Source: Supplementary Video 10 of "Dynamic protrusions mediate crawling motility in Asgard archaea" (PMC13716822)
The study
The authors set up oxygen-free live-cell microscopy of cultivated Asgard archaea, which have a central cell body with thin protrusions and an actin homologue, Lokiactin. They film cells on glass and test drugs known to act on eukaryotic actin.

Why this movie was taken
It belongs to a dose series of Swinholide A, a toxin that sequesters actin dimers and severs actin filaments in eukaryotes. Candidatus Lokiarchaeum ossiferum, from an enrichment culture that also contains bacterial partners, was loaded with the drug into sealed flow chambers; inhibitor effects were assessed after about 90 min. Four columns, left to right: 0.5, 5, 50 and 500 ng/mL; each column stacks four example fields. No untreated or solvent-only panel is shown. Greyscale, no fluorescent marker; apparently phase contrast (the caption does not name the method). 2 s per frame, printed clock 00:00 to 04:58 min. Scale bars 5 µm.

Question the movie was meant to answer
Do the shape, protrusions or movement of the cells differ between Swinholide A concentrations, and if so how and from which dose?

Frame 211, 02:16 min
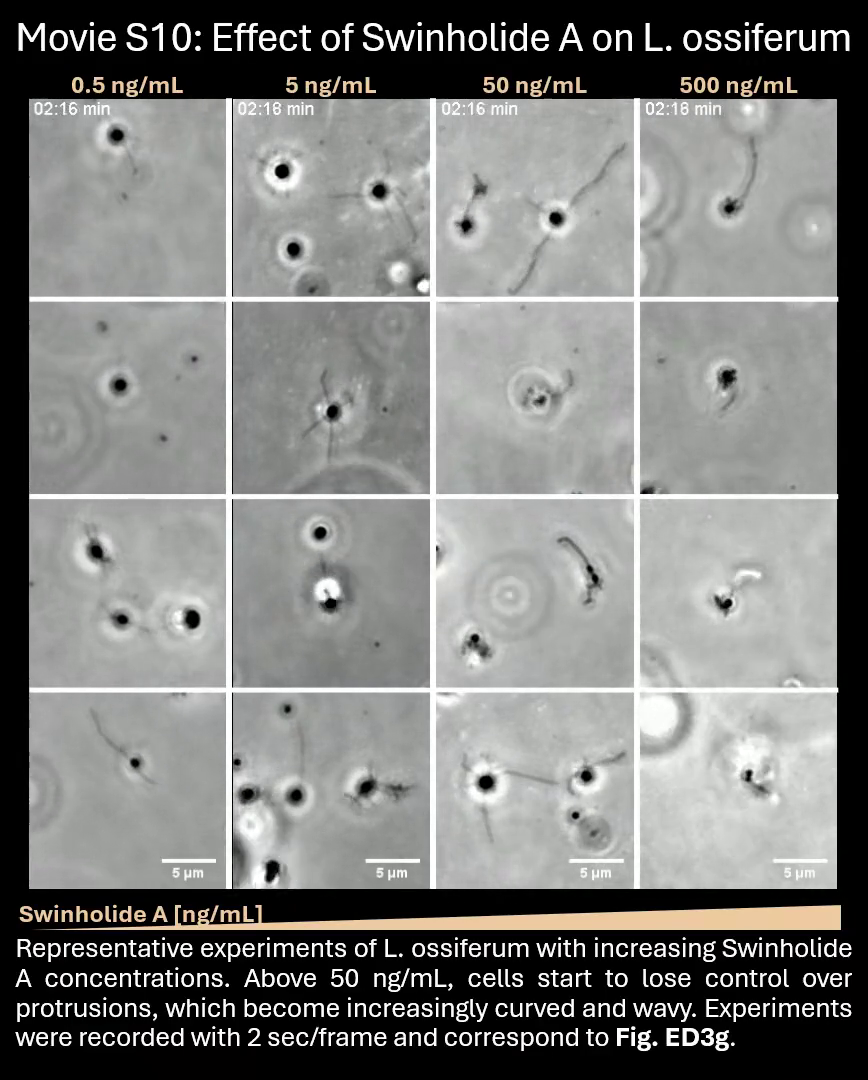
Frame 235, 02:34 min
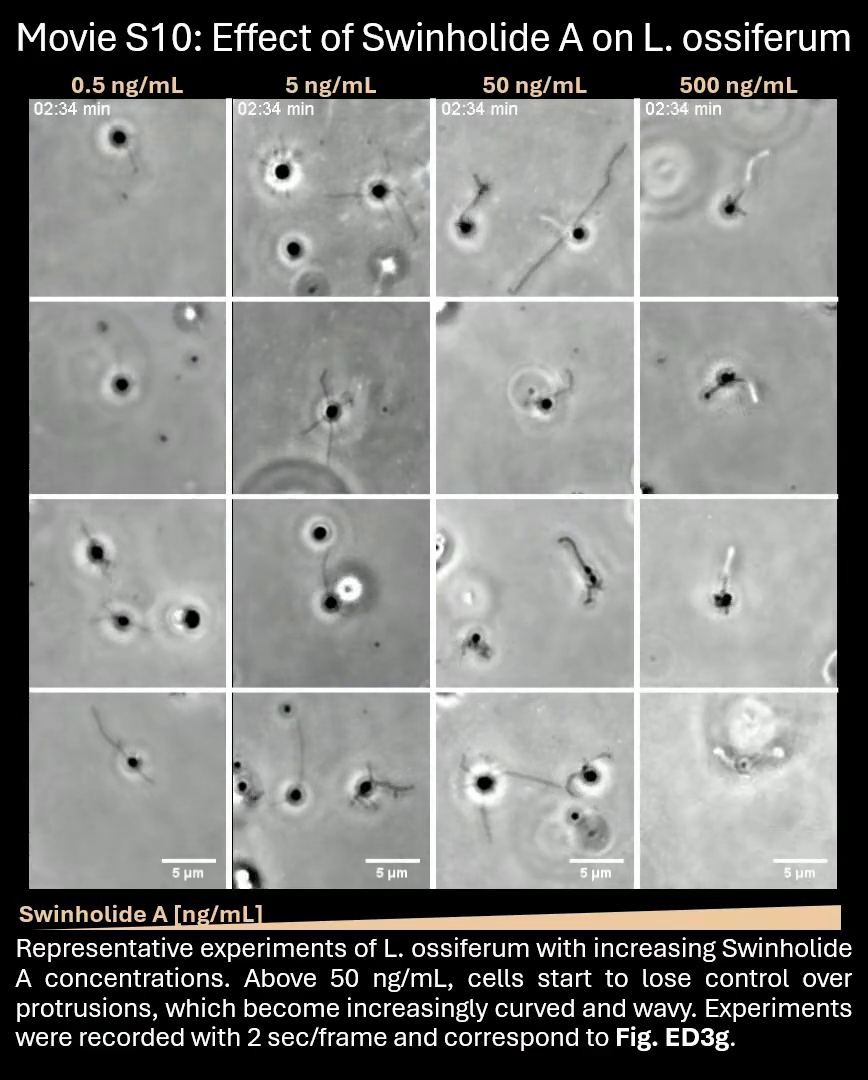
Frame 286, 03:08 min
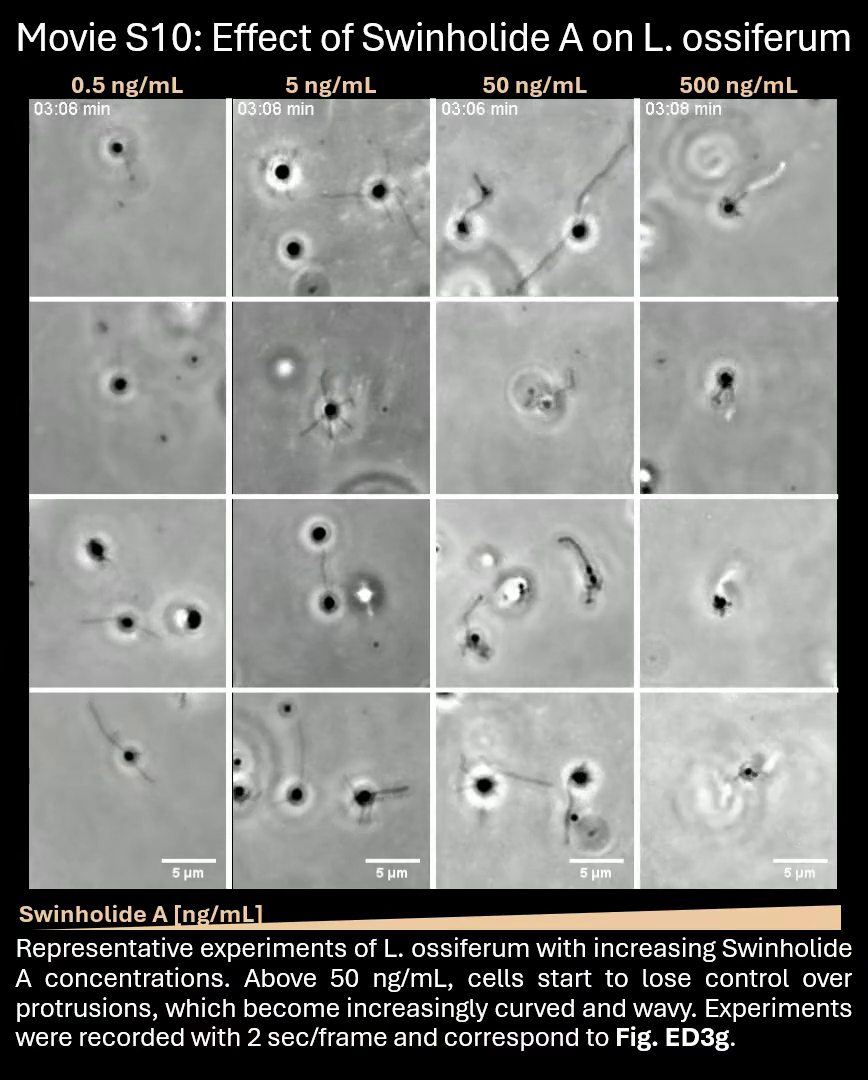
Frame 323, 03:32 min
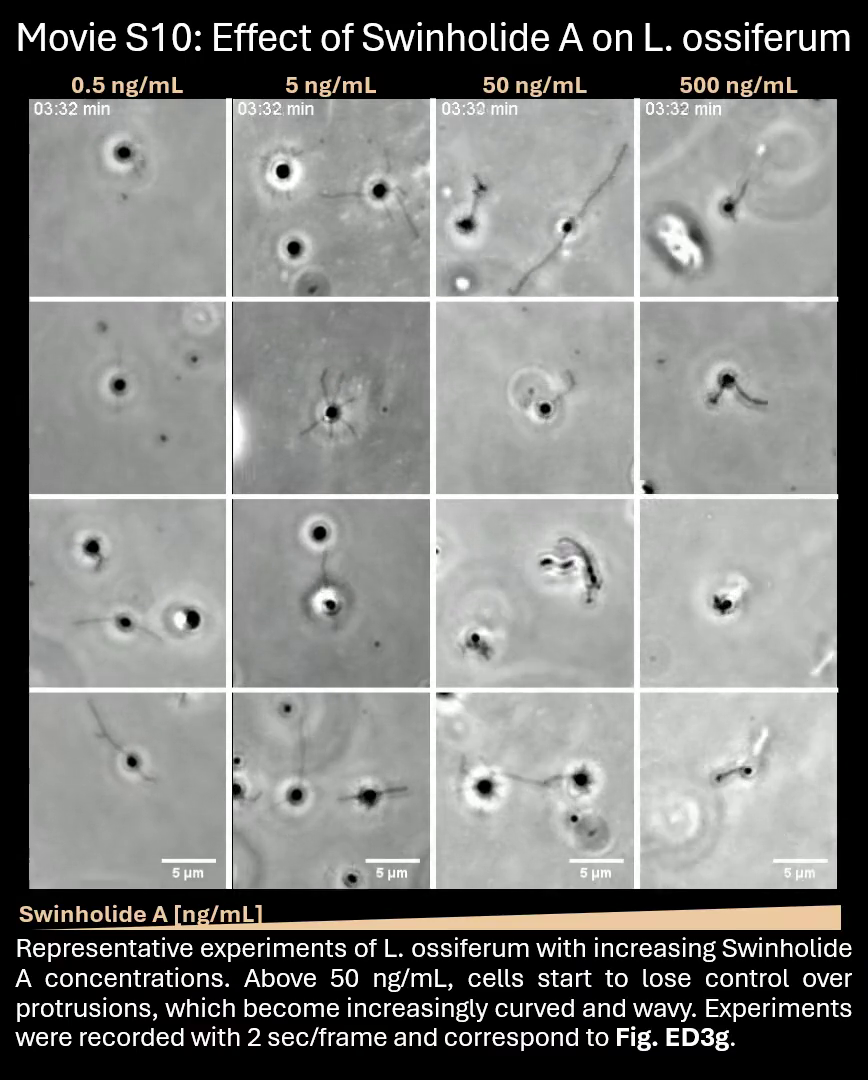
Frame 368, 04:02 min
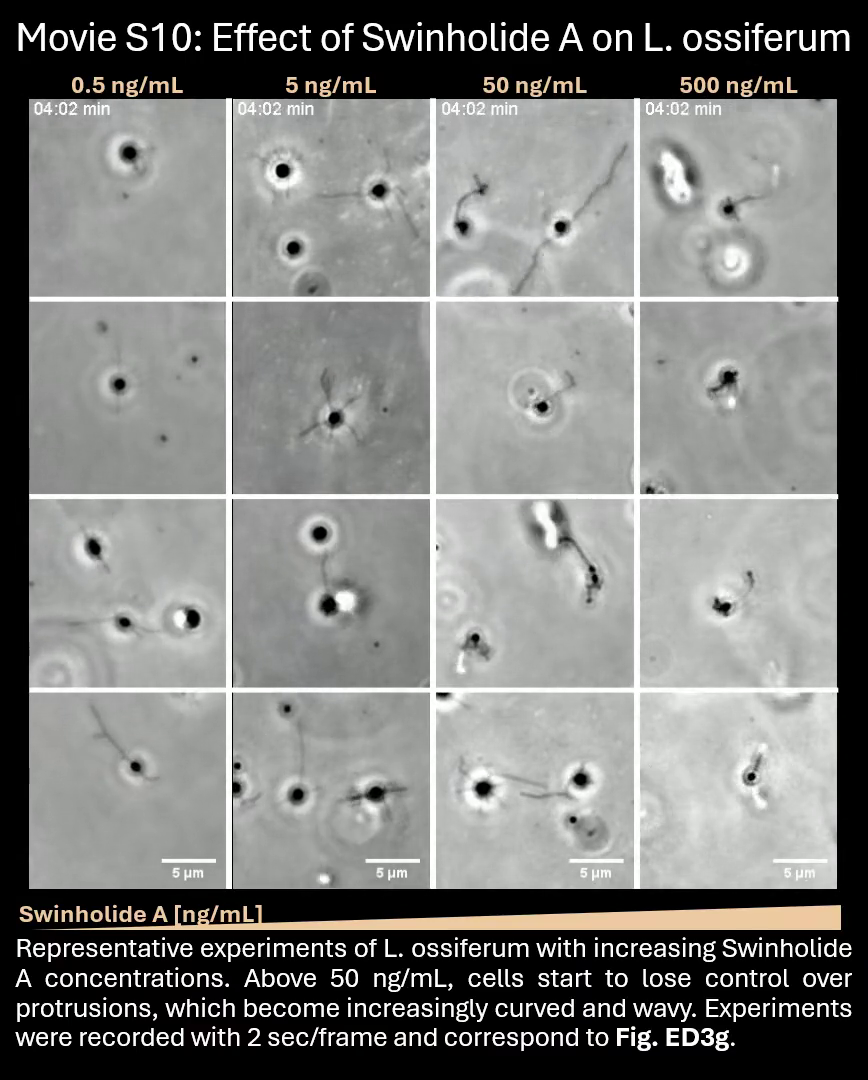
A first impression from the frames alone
Neighbouring protrusions may zip together from the base outward. Seen: the 0.5 ng/mL side branch first shows near the body (about 03:08). Its branch point then moves outward along the main arm, and after a brief zigzag near 04:46 the arm is a single smooth bow by 04:56. At 5 ng/mL, the splayed branched arm narrows into a tight pair (02:34-03:08), and the radiating cell draws two upper arms together from the base outward (by 04:02). Inference: these could be one process, lateral adhesion between protrusions that zips outward from the cell, rather than branching at a tip. A branch point moving outward is the geometry expected of zippering. Ordinary tip branching would leave the junction fixed or carry it inward with any rearward flow. Zippering could bundle thin arms into stiffer ones and help low-dose arms stay straight. Only three cells show it, and shifts in focus could mimic some of the motion.

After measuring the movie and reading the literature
Side branches travel outward along archaeal arms
In four of the six branch points examined in these Asgard archaea, the point where two thin arms meet moved outward from the cell body, including in two movies with no drug label, but nothing measured shows that the arms end up zipped together into lasting thicker pairs.

First, what could not be tested: whether fused membranes or paired tubes lie behind these forks, whether arm material flows outward, and whether dose matters. The files hold no membrane marker and no matched untreated panel, and no figure image was supplied.

The first reader saw a branch point move outward along an arm at 0.5 ng/mL Swinholide A and proposed that neighbouring arms zip into stiffer bundles. The motion is real in 2 of the 3 cells named. Lasting zipping is not supported.

In the 0.5 ng/mL cell a twig appears near the body at 02:16. Its junction moves about 2 µm outward in a minute while the arm tip barely moves. A branch then shows on the other side at almost the same spot, stays about 85 s while lengthening, and folds in within one 2-s step; a dark knot drifts on toward the tip. In the 5 ng/mL radiating cell two arms with separate bases join from the base, and the second ends as a knot. In the branched 5 ng/mL cell, twigs vanish and a faint parallel line never closes.

Two zipped arms should make the inner shaft twice as dark. During the locked phase it is 0.99 of the outer arm. Against this, the shaft rises to about 1.3-1.6 for some 8 s after the jump, and the merged base of the radiating cell reaches about 1.8 before falling to 1.3. Brief overlap or pairing therefore occurs or cannot be excluded; a lasting pair is not seen.

A drug is not required. In Video 2 a branch travels 1.9 µm outward, changes side and ends as a knot, with a temporary rise in shaft darkness. In Video 3 a branch moves about 4 µm with its advancing tip, so that arm lengthens between body and branch; shaft darkness is 1.14-1.31 of one arm. Another branch in Video 3 stays put. In all, 4 of 6 chosen branch points moved outward.

My reading, at about 55%, is a mobile branch point on one arm whose side branch is later absorbed. The four moving cases do not share one pattern, so a single mechanism is not shown. Actin transport and membrane tension are inference. The speed resembles the published growth rate, 1.5±0.6 µm/min. The paper reports side arms but, in the passages searched, not their travel. The nearest opened relative is axon zippering, with similar speeds but lasting pairs. What remains new is the tracked outward travel itself, in four cases.

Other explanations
Lateral adhesion zipping arms together (about 15%). For: a fork moves outward; separately based arms close in 1 cell, where the merged base is briefly about 1.8 times one arm, so temporary pairing there is not excluded. Against: inner/outer 0.99 over 395-429 in the 0.5 cell; no lasting doubling in the cells measured; the third cell never closes.

Fusion of two arm membranes from the base outward (about 20%). For: radiating cell, close to single mass after merging. Against: phase contrast cannot show fusion; the 0.5 ng/mL twig starts small, not as a full second arm. Best rival for the radiating cell.

Focus change or swinging seen in projection (about 10%). For: blur, halo, and the flank change could be a roll of the arm. Against: smooth 60-s slide, 85-s locked phase, still tip, repeats.

Drug effect: dose dependence untested; a drug is not required, since 2 branches in movies without a drug label do it. Stiffening of low-dose arms: not measured.

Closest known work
Nearest opened: PMC5478281: axon shafts zipper by adhesion against tension, vertices moving 0.3-2 µm/min. Same: outward-moving forks, similar speed. Differs: two axons stay paired; here no lasting pairing is measured.
PMC9834061 (opened): fixed L. ossiferum with branched protrusions, sometimes bundled filaments. Differs: no motion.
PMC13716822 (source, opened): live side arms; no junction tracking found.
Not opened, abstracts only: PMC8741771 and PMC10339789 (mobile junctions in membrane-tube networks), PMC11900186 (bulges at tubular junctions under tension).
Left as new: tracked outward travel of branch points in an archaeon, in 4 selected cases.

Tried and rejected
One zipping process in all three cells: the branched 5 ng/mL cell has no travelling fork. Lasting doubling of shaft mass: not found, though temporary rises were. Row-wise mass in the radiating cell was too disturbed by halo and replaced by a path-based measure. Arm merging in Video 2: lower-right pair compatible with one arm retracting, upper-left pair fades with no clear fork. Searches on protrusion zippering and filopodia merging gave nothing closer than axon zippering.

